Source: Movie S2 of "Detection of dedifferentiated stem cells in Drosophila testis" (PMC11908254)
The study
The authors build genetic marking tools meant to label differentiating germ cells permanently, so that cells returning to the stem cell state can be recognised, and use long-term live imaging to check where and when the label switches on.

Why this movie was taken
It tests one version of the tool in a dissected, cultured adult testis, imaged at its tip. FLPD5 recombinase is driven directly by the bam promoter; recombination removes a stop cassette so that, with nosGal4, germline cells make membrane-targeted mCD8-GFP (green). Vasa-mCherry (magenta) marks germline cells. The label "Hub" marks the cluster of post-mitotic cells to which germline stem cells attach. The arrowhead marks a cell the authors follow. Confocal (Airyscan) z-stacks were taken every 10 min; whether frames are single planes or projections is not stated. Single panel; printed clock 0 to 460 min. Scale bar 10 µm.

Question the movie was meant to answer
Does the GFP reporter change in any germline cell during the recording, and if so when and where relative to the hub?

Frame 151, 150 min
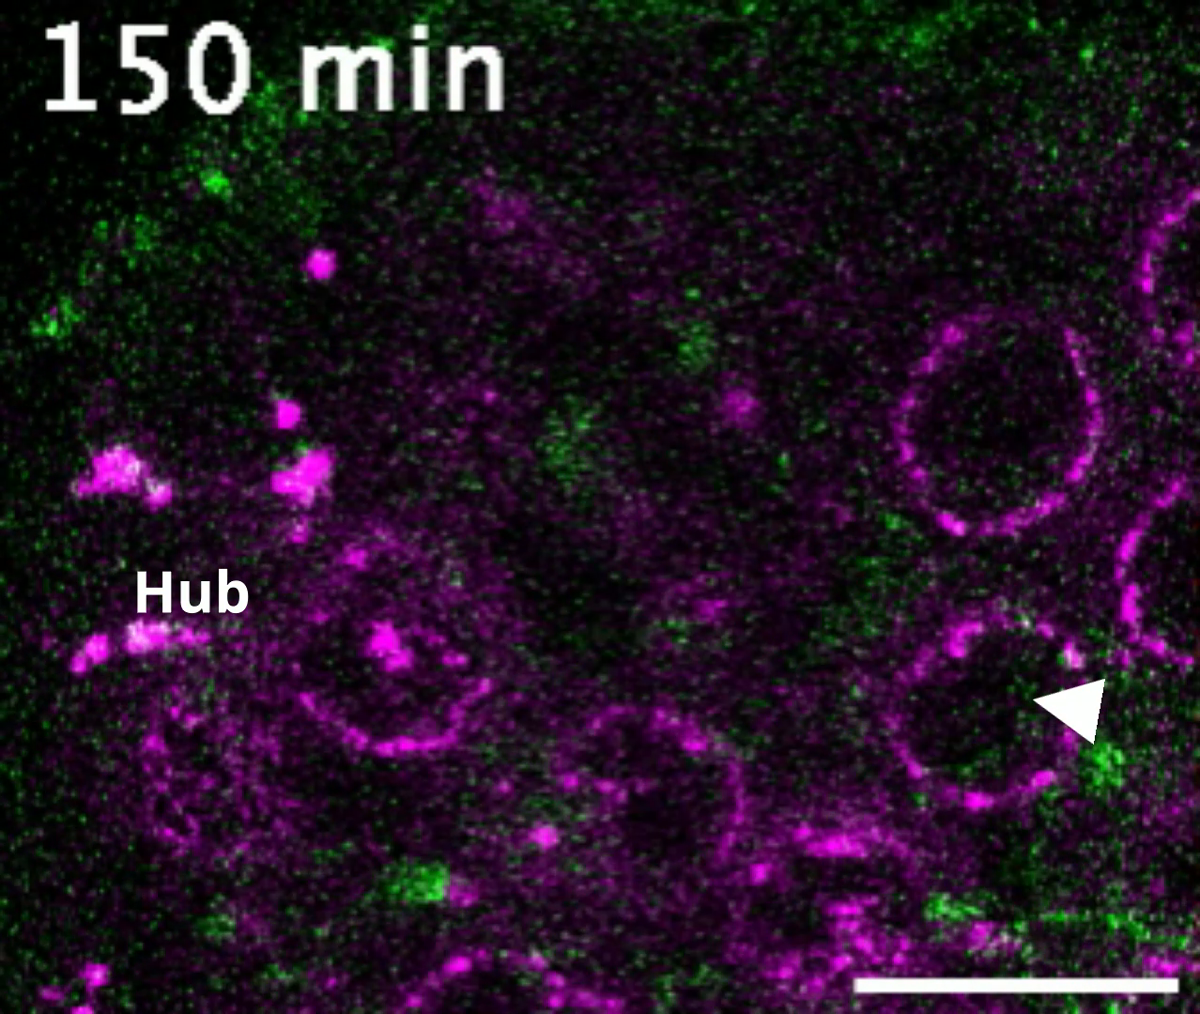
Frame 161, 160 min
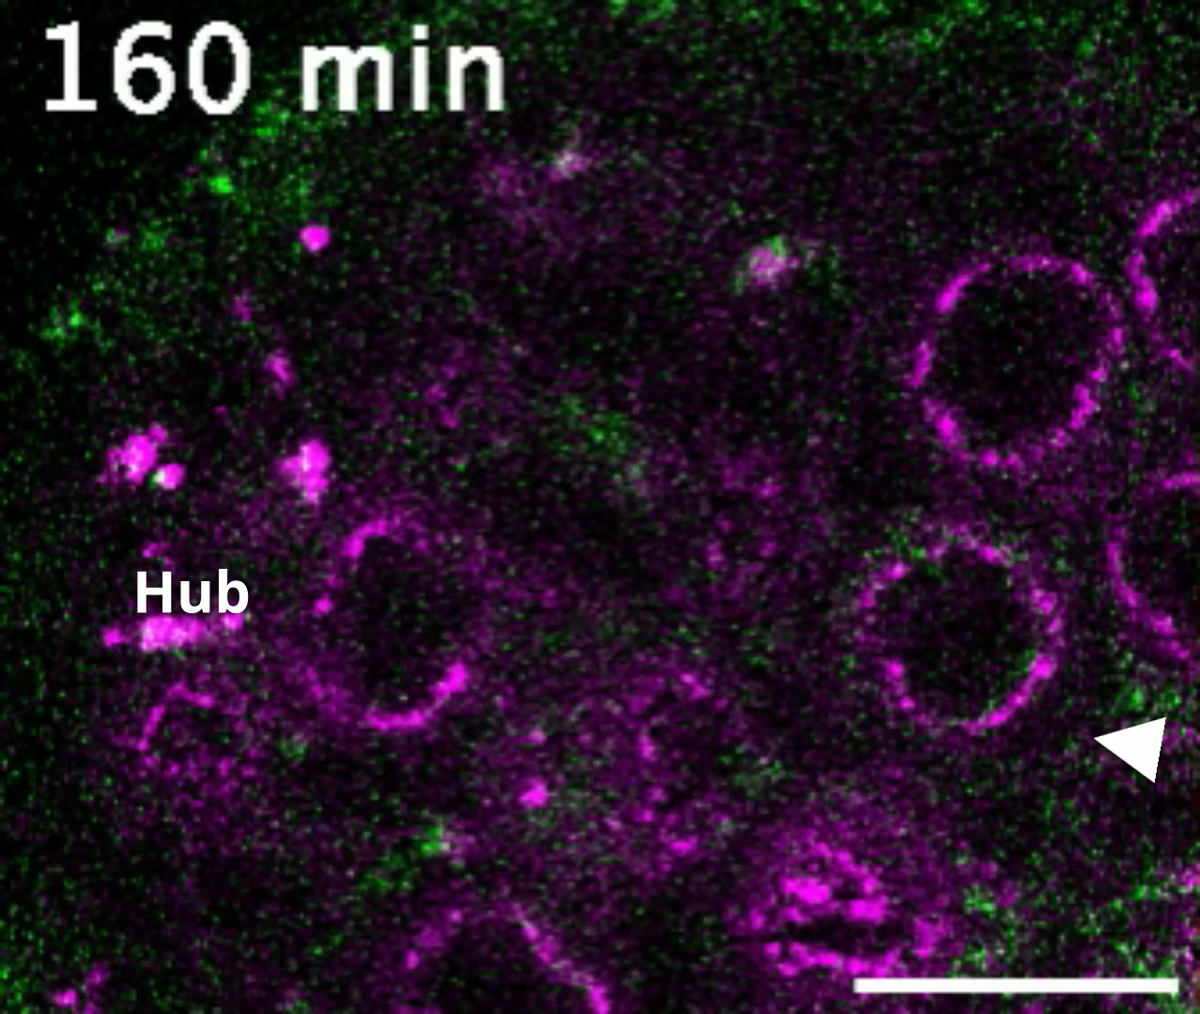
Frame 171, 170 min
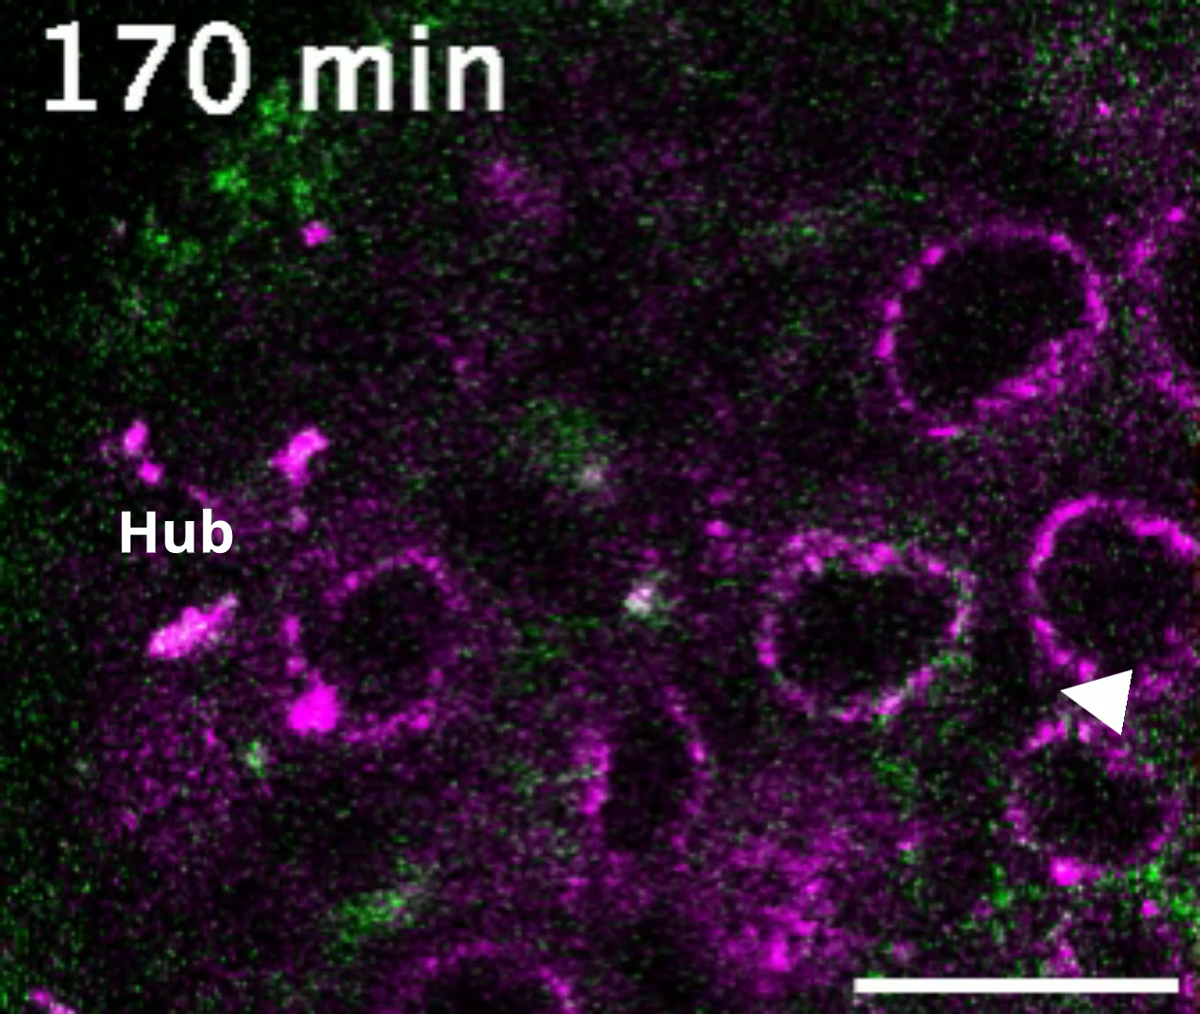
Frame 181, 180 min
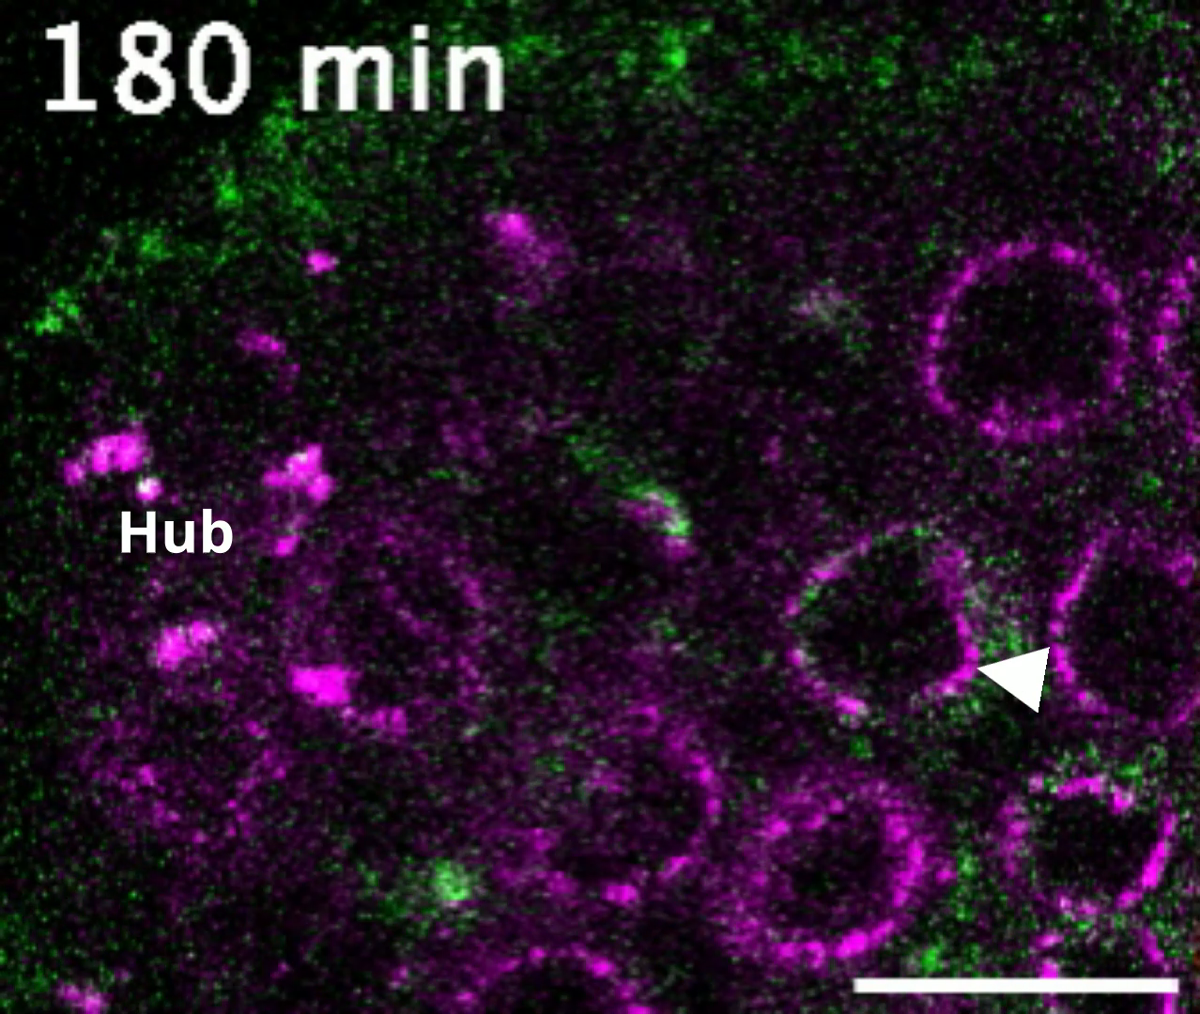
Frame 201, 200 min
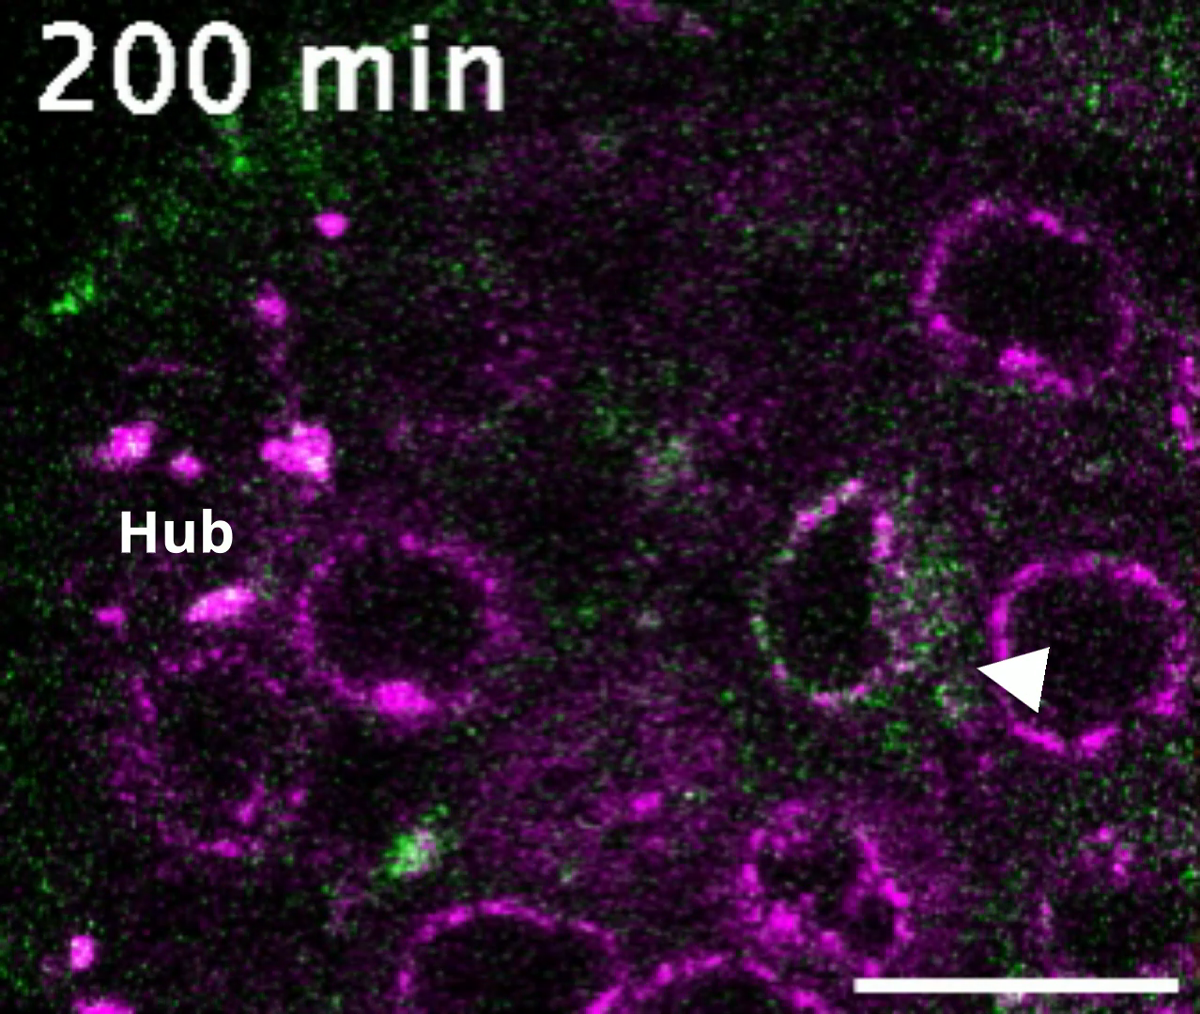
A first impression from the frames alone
A single germ cell gains bam-FLPD5-dependent GFP while its close neighbours stay negative. Frames: the Vasa-mCherry ring has no GFP until 130 min, broken arcs at 140-150 min, a weak ring at 160 min, a clear ring at 170 min, and about eight times the level on unlabelled nuclei by 360 min. The ring can be followed without a break across the onset, so this is unlikely to be an already labelled cell entering the section. Established: Bam is reported mainly in 4- to 8-cell cysts. Inference: if this is a gonialblast, as the authors say, very low or brief bam promoter activity may be enough for a recombinase, so the label would mark an earlier state than Bam protein does. It could also be a cyst cell or leaky FLPD5.

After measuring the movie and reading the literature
Testis germ cell switches on its GFP label
One fly testis germ cell about 20 µm from the stem cell niche switches on a permanent green label during the recording; this is real, but it is the event the authors filmed the movie to show and counted in their Figure 3D.

In the Drosophila testis, stem cells at the hub give rise to gonialblasts, which divide into connected spermatogonia. Bam protein is usually seen from about the four-cell stage. The authors put a recombinase under a bam promoter fragment so that a cell that has used it turns green for good. This movie follows one such cell.

What could not be tested comes first. The movie has one section, no cyst marker and no construct without the bam enhancer. The cause of the switch and the exact stage of the cell are therefore inferred.

The switch itself is real, in one of one followed cell. Its nuclear ring had a green excess of 8.1 ± 1.3 from 0 to 130 min, close to other nuclei (6.1). It reached 17.8 at 160 min, 30.5 at 170 min and about 92 at 360-440 min, when other nuclei averaged 9.3. Similarly bright Vasa rings did not turn green to this degree, so bleed-through is not the cause. The ring is visible in every image from 0 to 250 min. Against this, the signal returns to baseline at 150 min, the nucleus shifts 2-3 µm per image at 150-170 min, and the section only grazes the cell at 260-300 min.

Not every neighbour is negative. By my count, 26 of 315 control measurements exceed twice the baseline, 25 of them after 160 min. Some are labelled cells, one at lower right in a region already green early on. At 410 min another nucleus may share the label, but the green patch of the followed cell blurs this. The cell lies 18-23 µm from the hub, so gonialblast or small cyst stays open.

The event is already published in the source. The movie legend names it and Figure 3D shows the same cell, with 12 gonialblasts, 4 two-cell spermatogonia and 1 stem cell switching in 25 testes. Marking cells earlier than bam-Gal4 is the stated purpose of the tool. The figure clock appears to run 30 min behind the movie.

One inference goes slightly further. The construct's primers match those of the lab's fluorescent bam reporter, which is strong from the four-cell stage. So the recombinase may respond to weak or early activity of the same fragment. Leak remains possible: another cassette flips as often in stem cells as in gonialblasts. And nos-gal4 acts only to about four cells, so later flips would be under-counted.

Verdict: observation confirmed and already reported; mechanism only partly supported.

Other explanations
1. Stage-independent leak of FLPD5, about 20% for this cell. For: with nos>>GFP, GSCs flipped as often as GBs (11 and 12), which the authors call leak. Against: 1 GSC to 12 GB with this cassette. The needed control (no bam enhancer) does not exist here.
2. Cell is part of a 2-cell or larger cyst (overlaps with the main reading; GB against SG about 50:50 from the movie). For: distance; possible second labelled nucleus at 410-460 min (contaminated). Against: no second nucleus rises with it in this plane at 140-250 min. Stacks were taken at 2 µm steps but are not supplied.
3. An already labelled cell moved into the section, about 8%. For: 2-3 µm steps at 150-170 min, non-smooth onset, labelled cells nearby. Against: graded rise over more than 2 h with Vasa ring intensity held at about 80-114 from 140 to 260 min.
4. Bleed-through, display or focus artefact, about 2%. Against: Vasa rings of similar brightness in the same frames average 4-14.
5. Reporting bias: nos-gal4 acts until about the four-cell stage, so later flips would be under-reported; early-stage tallies do not show that firing is confined to early stages.

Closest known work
Nearest: PMC11908254 (opened), the source; same cell, same event, same GB conclusion. Nothing in the observation is left as new. What is left is only a cross-paper comparison of one bam fragment read out as fluorescence or as recombinase.
PMC10850516 (opened in passages): same bam primers in a fluorescent reporter; +39 Mad site needed to silence in GSCs; Bam staining turns on between 2- and 4-cell SGs. No recombinase.
PMC12458193 (opened in passages): same reporter strong from 4-cell SGs; bam smFISH by stage exists, GB values not read. No lineage switch.
PMC6070334 (opened in passages): bam-Gal4/FLP label assigned to 4- and 8-cell cysts; says not all dedifferentiating cells will be labelled, since GBs and 2-cell SGs may also revert. No live onset.
PMC8325955 (opened in passages): bam-gal4 from the four-cell stage, nos-gal4 from GSC to four-cell stage.
PMC12547877 (iScience version): tried, not in the open collection. Chen and McKearin 2003: cited in the above, not opened.

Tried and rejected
- Construct lacks the BMP silencer because it stops at the TSS: unlikely, because identical primers elsewhere are said to reach the start codon and the silencer site is at +39.
- Bleed-through from magenta: rejected by same-frame control rings.
- Whole-field drift explaining the steps at 150-170 min: the field shift is small there, so the cell or the chosen plane moved.
- First drift run failed on a library argument and was repeated.
- 260-300 min contours are unreliable and were left out of the averages.
- A clean ring on the second nucleus at 410 min: not established, green rises outward with no peak.

